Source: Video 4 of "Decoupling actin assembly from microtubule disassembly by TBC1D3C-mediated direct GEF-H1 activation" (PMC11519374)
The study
The authors use U2OS human cells in which doxycycline switches on TBC1D3C, a hominoid-specific protein of unclear function. They ask how it affects actin filaments, microtubules and GEF-H1, a RhoA activator that can bind microtubules.

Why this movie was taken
It belongs to a live-imaging set following the three labels in cells after doxycycline is added to induce wild-type TBC1D3C. Actin was labelled with SiR-actin (red), GEF-H1 with GFP-GEF-H1 (green) and microtubules with mCherry-tubulin (magenta). The caption for this file says merged channels, but the frames shown contain only magenta, so this is probably the microtubule channel (captioned as Video 3); the file order may differ from the captions. Single panel, DeltaVision, 60x oil objective, 37°C, deconvolved maximum-intensity projection. Images were taken every 30 min according to the methods; the printed clock runs from 0 to 720 min in the frames shown. A scale bar is drawn, but its length is not stated for the movie.

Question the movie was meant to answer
What happens, if anything, to the labelled cytoskeleton over the hours after TBC1D3C expression is induced?

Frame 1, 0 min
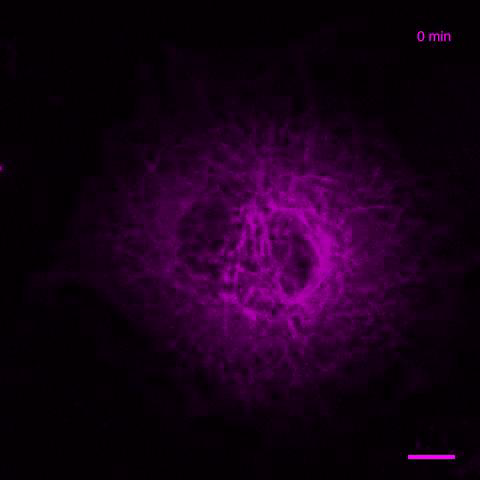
This U2OS cell is in interphase and well spread, with mCherry-tubulin built into a microtubule network that is densest around the nuclear region and thins toward the cell edge. In cells like this, microtubules grow from the centrosome and Golgi, constantly lengthen and shrink at their plus ends, and serve as tracks for transport. They also restrain contractility: other work shows that GEF-H1 is held inactive on microtubules, and that its release activates RhoA, which drives myosin contraction and actin stress fibres. Doxycycline makes the cell transcribe and translate TBC1D3C, which should take hours to accumulate, so the experiment asks whether the network is kept, reorganised or lost as the protein builds up.

At the start the network looks intact. Wavy filaments and bundles curve around two tubulin-poor ovals, probably two nuclei in one cell, although a lobed nucleus or two overlapping cells could look similar. Several bundles run between the ovals, and a thick band hugs the outer side of one, possibly near the centrosome, which cannot be picked out. Finer filaments spread outward into a faint, thin periphery. Little TBC1D3C is expected yet, so this probably serves as the baseline. GEF-H1 and actin are not visible in this channel.

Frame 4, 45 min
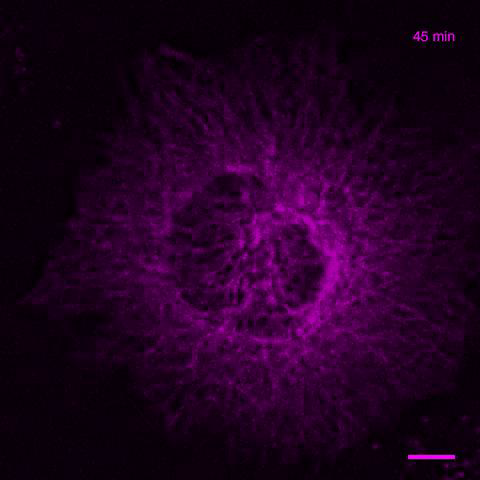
The cell keeps a full interphase microtubule network, with no sign of depolymerisation or collapse. Fine filaments now radiate into the periphery on nearly every side, the tubulin-poor ovals look wider and clearer, and the thick band still hugs the outer side of one oval. The frames printed 0, 15 and 30 min repeat one exposure of the cell, with filaments in the same places under changing display, so they cannot show microtubules turning over or sliding. The whole change lies between that exposure and the one first shown at 45 min, and its speed is unknown.

Microtubules grow by micrometres per minute in other cells, so growth outward, or flattening of the cell, could produce it. A shift of focus toward the substrate is at least as likely, because centre and edge changed together, the upper and left margins were already faintly present, and the companion GEF-H1 clip shows filaments near this cell's margin at its 0 min. The thin periphery in the earlier note may therefore have been underestimated. TBC1D3C has probably barely accumulated, so I would not credit it with this change yet.

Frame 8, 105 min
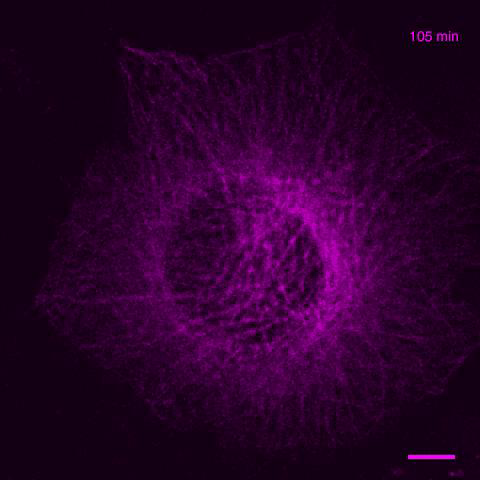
The cell keeps its microtubule network and stays spread, and its microtubules now clearly reach the margin. Tubulin lines the upper edge, which bows inward between pointed corners, and one straight bundle runs from the nuclear region to the left-hand corner. In other spread cells, corners like these are adhesion sites and the arcs between them are under actomyosin tension, so this cell is probably pulling on its anchors while microtubules grow out to them. That is ordinary U2OS behaviour and does not by itself indicate GEF-H1 release.

The 45 and 60 min frames show one exposure and the 75 to 105 min frames show the next, so the cell is caught at two moments here; its stillness within each set is not stability, and the step between them is not evidence of an abrupt change. Focus may contribute. The tubulin-poor area now has one rounded outline crossed by bundles, which weakens the two-nuclei reading in favour of one large or lobed nucleus, or two pressed together. The thick band beside it persists. I see no TBC1D3C-dependent microtubule loss yet.

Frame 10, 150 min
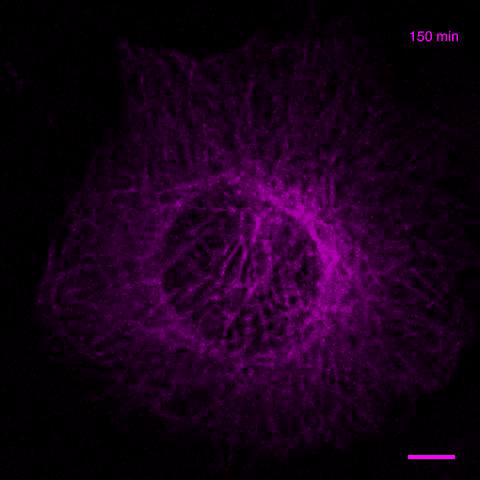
The cell keeps its microtubule network and remodels it locally, with no net loss that I can attribute to TBC1D3C. By 120 min the bundle running to the left-hand corner is no longer distinct, and filaments instead curve along that margin. This fits microtubules bending or regrowing along the edge, as they do in other spread cells, rather than disassembling. The upper corner and its concave edge persist, so the cell has kept that anchorage.

Microtubules now outline one large rounded nuclear region, with the thick band still along one side and bundles crossing above or below it. This further favours a single large nucleus over two, and the companion GEF-H1 clip shows one nuclear outline in this cell.

The 150 min frame repeats the 120 min exposure, so bundles that stay in place over the nucleus are not evidence of long-lived microtubules. The dimmer look at 150 min is a darker display: tubulin outside the nuclear region stays at about two fifths of its perinuclear level. Little TBC1D3C may have been made by now.

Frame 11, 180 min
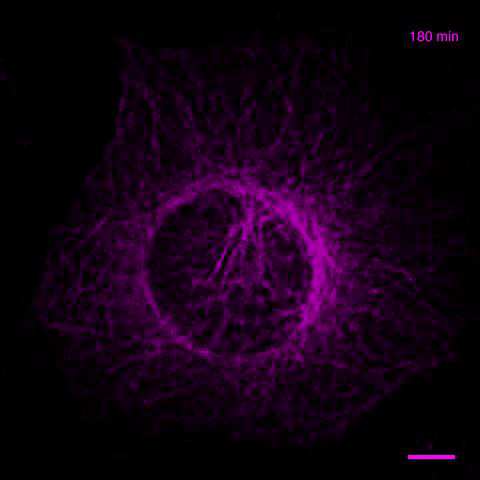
The cell still holds a microtubule network that reaches its margins, and it has drawn more of its microtubules into a ring around the nucleus. At 150 min the nuclear outline was bright mainly on one side. By 180 min microtubules form a nearly closed ring, and the bundles over the nucleus fan out from one point on its upper rim. That point could be an organizing centre or a groove in the nucleus where microtubules gather; tubulin alone cannot tell which.

The peripheral filaments look sparser, but the display is also darker, cutting off faint signal first, and filaments still reach the left and right margins, so I do not read this as thinning. The lower-right margin, rounded before, is now straighter and drawn inward, which suggests local retraction or tension between anchors.

The printed clock may also overstate elapsed time: the companion GEF-H1 clip shows this same arrangement of filaments and edges at its 105 min. Some TBC1D3C may have been made, so an early effect is possible, but ordinary remodelling could produce the same picture, and GEF-H1 release cannot be judged here.

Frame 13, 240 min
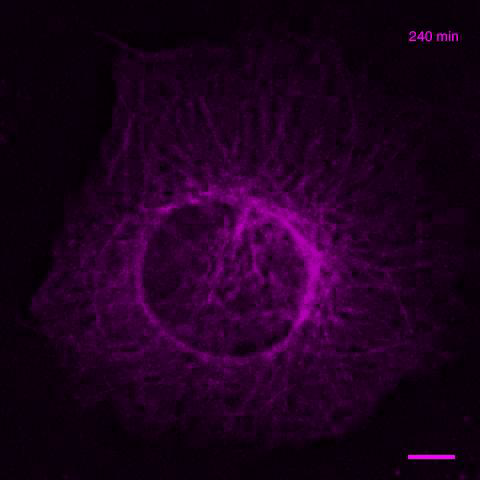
The cell keeps its microtubules but rearranges them into a smoother cage around the nucleus, with straighter filaments radiating from it. The 210 min frame repeats the 180 min exposure, so the change belongs to the exposure first shown at 240 min. There the perinuclear ring is more continuous, and the bundles fanning over the nucleus have given way to a short stub and a few wavy strands. The stub still meets the rim where the fan did. Filaments outside the nucleus also spread outward from near there, which modestly favours an organizing centre over a groove. These clear radial filaments argue further against peripheral thinning.

The upper-left corner now trails a thin tubulin-containing strand beyond the cell edge, probably a retraction fibre or a thin process still attached outside, while the lower-right margin draws in slightly further. The cell is probably shortening its edges between anchors, which would fit rising contractility but also ordinary edge movement. Tubulin looks hazier between filaments, but the background brightens too, so display scaling explains this better than partial depolymerisation. A TBC1D3C effect remains possible but unproven.

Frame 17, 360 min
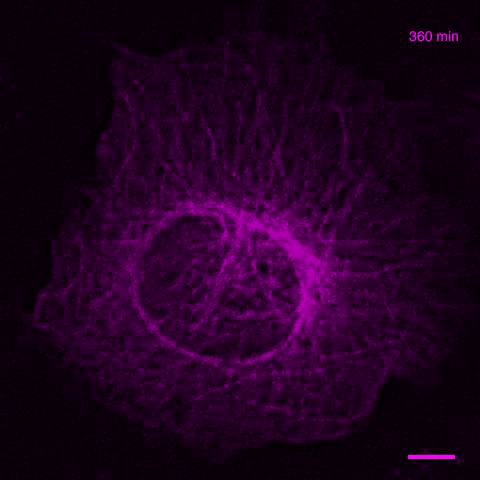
The cell keeps its microtubule network as its nuclear region flattens from nearly round to oval and begins to shift toward the lower margin. Microtubules follow an inward fold in its outline: at 330 min the upper rim curls inward, and a bundle runs from that notch across the nucleus, clearer at 360 min. This favours a groove over the organizing centre I preferred earlier, although a centrosome can sit in such a groove. Microtubule bundles can indent nuclei in other cells, but a lobed nucleus they merely follow would look the same.

Frames from 240 to 300 min show one exposure and those at 330 and 360 min the next. The rim softening and overlying filaments emerging within each set are therefore changes in picture rendering, neither microtubule rebuilding nor a focal shift.

The lower-right margin acquires a sharper inward notch, consistent with local retraction or tension. Several radial filaments remain distinct, some bent, and the peripheral share of tubulin does not fall, which argues against partial depolymerisation. A TBC1D3C effect on microtubule abundance is still not evident.

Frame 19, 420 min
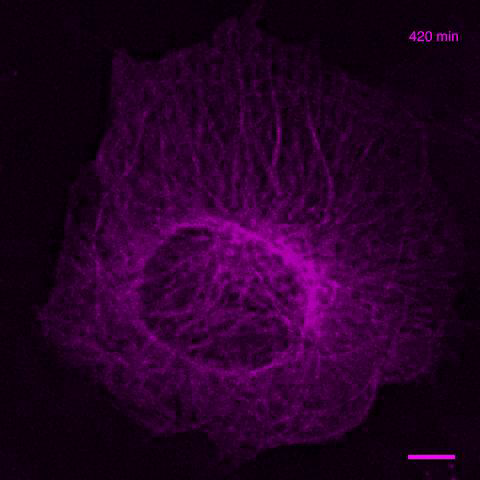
The cell keeps a dense microtubule network and extends it toward the upper margin while its nucleus shifts the other way. The 390 min frame repeats the earlier exposure; in the next, at 420 min, long microtubules or thin bundles run almost parallel from above the nucleus toward that margin, where a pointed projection is now distinct. The nucleus lies about a quarter of a scale-bar length nearer the lower margin, so the region above it is deeper. Microtubules probably grew or were realigned there, supporting a protrusion or a corner under tension; the peripheral share of tubulin rises, although faint signal was already there and focus may exaggerate the step.

The inward curl of the nuclear rim and its thick bundle are less distinct, and finer filaments cross the nucleus instead. That fits a shallow fold, or microtubules that merely suggested one. The thick band beside the nucleus persists.

A new concavity appears in the lower margin, suggesting local retraction. The companion GEF-H1 clip shows this same arrangement at its 180 min, so induction may be much shorter than the printed seven hours. TBC1D3C has not caused visible network loss, though remodelling without loss remains possible.

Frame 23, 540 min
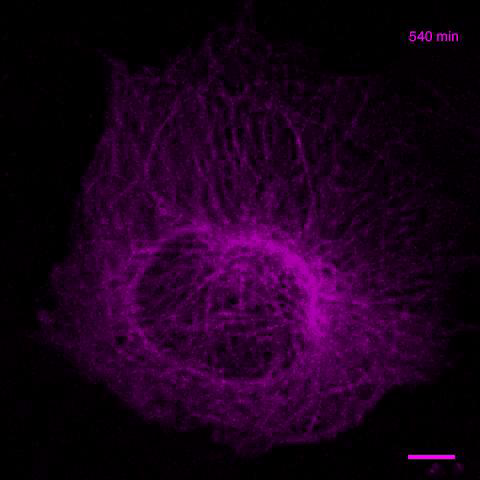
The cell keeps its microtubule network, moves its nucleus still nearer the lower margin and bends microtubules in the deep region above it. The 450 min frame repeats the 420 min exposure, and frames from 480 to 540 min all show the next one, so the change has no plateau that can be measured. Long microtubules or bundles behind the upper margin now bow outward around straighter ones, as filaments do when compressed or when they grow along a curved boundary.

The upper edge beside the left corner dips a little further, but the corner itself has hardly withdrawn. Its thin strand, first visible at 240 min and hard to see at 420 min, is clear again, so this attachment has probably lasted rather than formed now. Tension could produce the dip and the bowing, and TBC1D3C could contribute, but ordinary edge turnover would look similar.

The lower margin has smoothed, so its concavity did not lead to progressive retraction. A smooth perinuclear ring shows the upper notch again at 480 min, so I discounted a lasting nuclear groove too soon. Filaments over the nucleus emerge by 540 min only as the same picture sharpens. No microtubule loss is clear.

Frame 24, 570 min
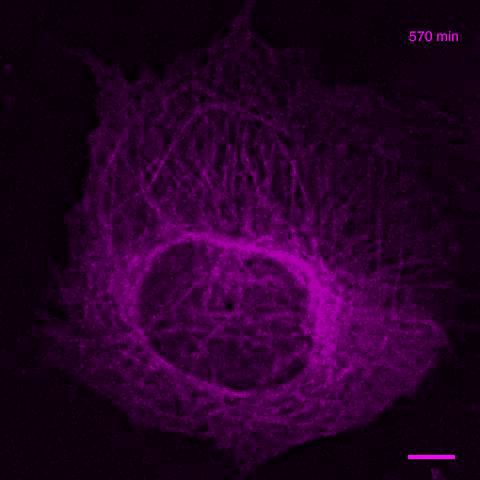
The cell pushes out its right side while keeping its microtubule network and gathering it into a nearly unbroken cage around the nucleus. The lower-right notch seen at 540 min has filled as that margin moves outward, making a broad lobe with hazy tubulin and fine filaments inside. This is protrusion that microtubules accompany, rather than an edge pulled straight by tension. The companion actin clip shows a similar right-hand bulge at its 300 min, so induction may be shorter than the printed clock suggests.

The thick band beside the nucleus now continues into a smooth rim, and the upper notch is reduced to a shallow flattening, so any groove is probably slight or variable. The nucleus has again shifted toward the lower margin.

Toward the upper margin, the two outward-bowed bundles now appear joined across the top as an arch over straighter filaments. Microtubules probably curve along an internal boundary or bend under compression; actin arcs could provide either, but actin is not visible in this channel.

The upper-left strand remains without reaching farther, while the cell body at its base widens outward. Growth on both sides weakens the case for steadily rising contractility. TBC1D3C has caused no evident microtubule loss.

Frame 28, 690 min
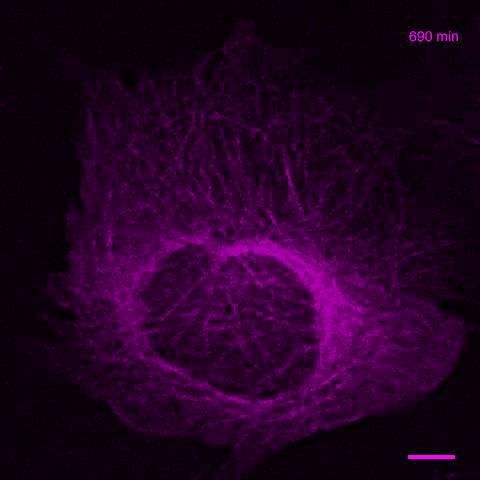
The cell keeps its microtubule network as it enlarges its right-hand lobe and breaks up the arch above the nucleus. The 600 min frame repeats the 570 min exposure, and frames from 630 to 690 min all show the next. In it the lobe reaches farther out and has a smooth, rounded front, with hazy tubulin and some fine filaments inside, as expected of a protrusion that microtubules are entering. The left margin also moves out. The lower corner now tapers into a narrow tail beside a concave edge, as expected where an adhesion holds while neighbouring edge pulls in.

The continuous arch toward the upper margin is gone, and shorter, straighter bundles run there instead, so its microtubules probably turned over or slid free of whatever bent them.

The upper nuclear notch returns at 630 min. Filaments over the nucleus then sharpen by 690 min without moving, so this is the same picture rendered more clearly, neither regrowth nor refocusing.

The companion actin clip shows this lobe at its 330 min. Protrusion on both sides alongside local retraction argues against cell-wide contraction, and TBC1D3C still causes no evident microtubule loss.

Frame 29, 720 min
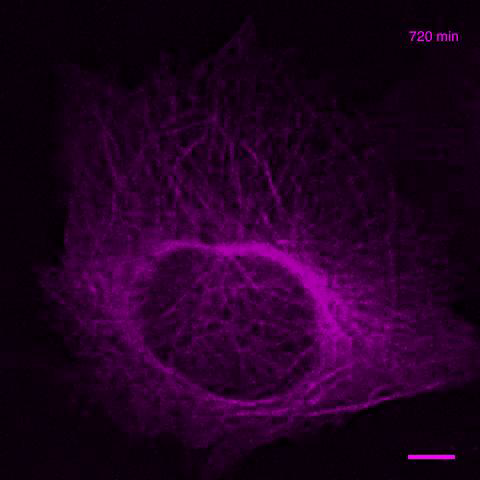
The cell still keeps its microtubule network in the last exposure, and it draws its rounded right-hand lobe into a tapering extension that runs beyond the field. Microtubules below the nucleus now gather into long bundles, one tracing the nearly straight lower-right edge along that extension. The cell has probably anchored farther out and put this edge under tension, with microtubules aligning along it, but the tip cannot be seen. On the opposite side the upper-left margin advances outward and its thin strand is no longer separate, so the cell is spreading there too.

Toward the upper margin, filaments that were mostly straight bend and cross again beneath a sharper projection, consistent with turnover or buckling. The nuclear rim closes over its notch, leaving a shallow dip, so that feature comes and goes between exposures.

Across the movie the cell remodels edges and bundles repeatedly without sustained collapse or clear microtubule loss. The companion actin clip reaches this outline at its 360 min, so this is probably nearer six hours of induction than the printed twelve. TBC1D3C could still alter microtubule stability or GEF-H1 binding, but tubulin alone, without an uninduced control, cannot show that.

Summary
This U2OS cell keeps an interphase microtubule network in every exposure after induction while changing its arrangement and shape. Microtubules act as transport tracks, help position the nucleus and, in other work, hold GEF-H1 inactive; releasing it activates RhoA [PMC7399486]. The 29 frames contain only twelve distinct tubulin exposures, each held for one to three frames, and the clip probably covers about the first six hours rather than the printed twelve: companion clips of the same cell reach the final outline at 360 min (actin) and 240 min (GEF-H1, whose own clip also repeats or skips exposures). All times below are printed times. At 0 min tubulin is concentrated around the nuclear region; filaments reach the margins clearly from 45–75 min, through growth, flattening or refocusing. By 180 min a perinuclear ring nearly closes. From 330 min the nuclear region flattens and shifts toward the lower margin while long microtubules occupy the deepening area above it; these bow at 480 min, form an arch at 570 min, straighten at 630 min and cross again at 720 min. The lower-right edge first draws in (180–360 min), then protrudes as a lobe (570–630 min) and a long extension (720 min), while the upper-left margin also advances after 540 min. The two-nuclei reading at 0 min gave way to a single large nucleus.

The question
The movie answers partly. Microtubules are neither lost nor collapsed: filaments still reach the periphery at 360, 540 and 720 min, and tubulin there rises from about two fifths to about half of its perinuclear level between 105–150 and 420–720 min. They do rearrange, with a more continuous perinuclear cage and long bundles along the lower-right edge at 720 min. Whether TBC1D3C causes this is not shown, because there is no uninduced cell, no readout of TBC1D3C and only one cell; later hours of induction may not be shown at all. Repeated exposures mean that stillness between frames is not stability, and focus and display scaling limit comparisons of intensity. Stability and turnover cannot be measured. The file is the microtubule channel alone, so by itself it says nothing about actin, GEF-H1 location or RhoA activity.

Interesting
1. The nucleus moves off-centre and flattens. Between 150 and 720 min its centre shifts about one scale-bar length toward the lower margin, and its outline goes from nearly round to about 1.3 times longer than wide. The companion GEF-H1 clip, which runs later in this cell's history, shows the nucleus returning toward the centre, so this is probably a reversible excursion rather than lasting polarisation. Microtubule motors or actin flow could move it. I am fairly sure of the displacement, unsure of the cause. Test: track nucleus, centrosome and cell outline with and without doxycycline, then inhibit dynein or myosin II.

2. The thick band beside the nucleus appears in all twelve exposures. It could be microtubules organised by the centrosome or Golgi, or a long-lived bundle. I am confident the structure recurs, not what it is. Test: co-label centrosome and Golgi, stain acetylated tubulin, and photoactivate tubulin to measure turnover.

3. The notch in the upper nuclear rim comes and goes between exposures (clear at 360 min, shallow at 720 min). Microtubules might indent the nucleus reversibly, but focus could explain it; confidence is low. Test: image a lamin marker in full z-stacks, adding brief nocodazole.

